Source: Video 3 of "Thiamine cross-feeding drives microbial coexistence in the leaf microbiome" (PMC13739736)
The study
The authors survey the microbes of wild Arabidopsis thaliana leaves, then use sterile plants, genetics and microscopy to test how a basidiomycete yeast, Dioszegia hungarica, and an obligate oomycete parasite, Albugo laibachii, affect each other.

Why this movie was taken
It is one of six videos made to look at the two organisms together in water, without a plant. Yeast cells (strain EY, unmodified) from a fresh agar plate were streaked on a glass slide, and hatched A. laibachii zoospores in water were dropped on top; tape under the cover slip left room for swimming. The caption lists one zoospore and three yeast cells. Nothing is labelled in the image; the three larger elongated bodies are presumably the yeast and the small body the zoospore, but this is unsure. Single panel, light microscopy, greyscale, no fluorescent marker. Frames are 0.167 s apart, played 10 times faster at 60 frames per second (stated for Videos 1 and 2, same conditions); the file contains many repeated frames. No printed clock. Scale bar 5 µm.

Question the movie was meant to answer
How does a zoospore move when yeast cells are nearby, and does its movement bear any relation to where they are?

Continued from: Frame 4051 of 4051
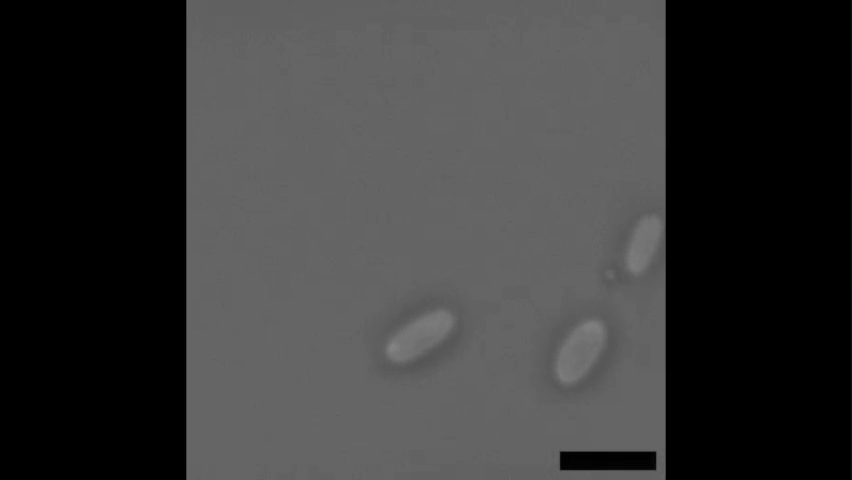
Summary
*Dioszegia* yeasts have no swimming organ, whereas oomycete zoospores generally swim with flagella. Without leaf cues, any link between them here must come from diffusion, flow, adhesion or sensing. The presumed zoospore wandered about 10 µm net, with reversals and no swimming run. It skirted the bright-poled yeast by frame 343, left, returned to about 0.5 µm from its wall by frame 1702, lingered there to about frame 2008, then crossed open water. By frame 2953 it had reached the narrow yeast, the middle cell at the start. Several possible contacts with that cell followed, one broken by a visit to the third, broader yeast, and each ended in separation. During part of this it was defocused and overlapped the cell's outline, so some apparent contacts were probably passes above or below.

The yeasts turned independently. The bright-poled and narrow cells spread from roughly 4 to 13 µm apart, while the third shifted less than 1 µm net. Uniform drift cannot explain this; thermal jostling near the glass, perhaps with weak local flow, can. No budding or lasting attachment was seen.

The nominal 11 min is probably far too long. In Video 4, where each stored frame is a new image, a similar body spreads about eight times more per frame, at a rate close to free diffusion. If the two bodies are alike, the time shown here is nearer one and a half minutes.

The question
The movie answers partly. The body moves like a diffusing particle: its mean square displacement grows linearly, its steps are no smaller near a yeast than away from one, and it shows no average drift toward the nearest cell from a distance. It made repeated close passes (frames 1–343, 1702–2008 and 2893–4051) and as many departures (703, 1306, 2179, 3241). It stayed within about 4.5 µm of a yeast throughout, but simulated random walkers with the same step size stayed as close up to frame 2940 in about 4–10% of runs, which is not strong evidence of association, especially as the recorded scene was probably chosen because the two were near each other. Attraction, avoidance and trapping remain undemonstrated; a weak, short-lived hold is not excluded by one path without a yeast-free comparison.

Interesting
First, the small body is only about 1 µm long, sometimes rod-like, and shows no flagella or swimming runs. *Phytophthora* zoospores are about 10 µm across (PMC9068220) and swim at around 100 µm/s (PMC11554144). Bodies of similar size appear in Videos 1, 4 and 5, so this is not one odd specimen. It could be a bacterium, particle or fragment, or an unusually small zoospore. I am fairly confident of its size, but not of what it is. Membrane, DNA and flagellar stains, or a species-specific probe, would test this.

Second, the body's quietest stretch came beside the bright-poled yeast (frames 1702–1828), when its mean square step was under half its earlier value. A soft capsule or secreted polymer could slow it there, but a random path of this length often has an equally quiet stretch, so confidence is low. India ink would reveal a capsule, and tracking inert beads beside normal and washed or capsule-deficient yeast would test its effect.

Third, one yeast carried a bright spot at the same pole through the movie, dimmer around frames 1800–2600 and clearest after about 3000, probably as the cell rolled. *Dioszegia* species bud at the poles (PMC10858432), so a bud scar could cause it; a polar granule or lipid body could too. I am moderately sure it belongs to the cell. Nile red, calcofluor white and focal stacks would distinguish these.

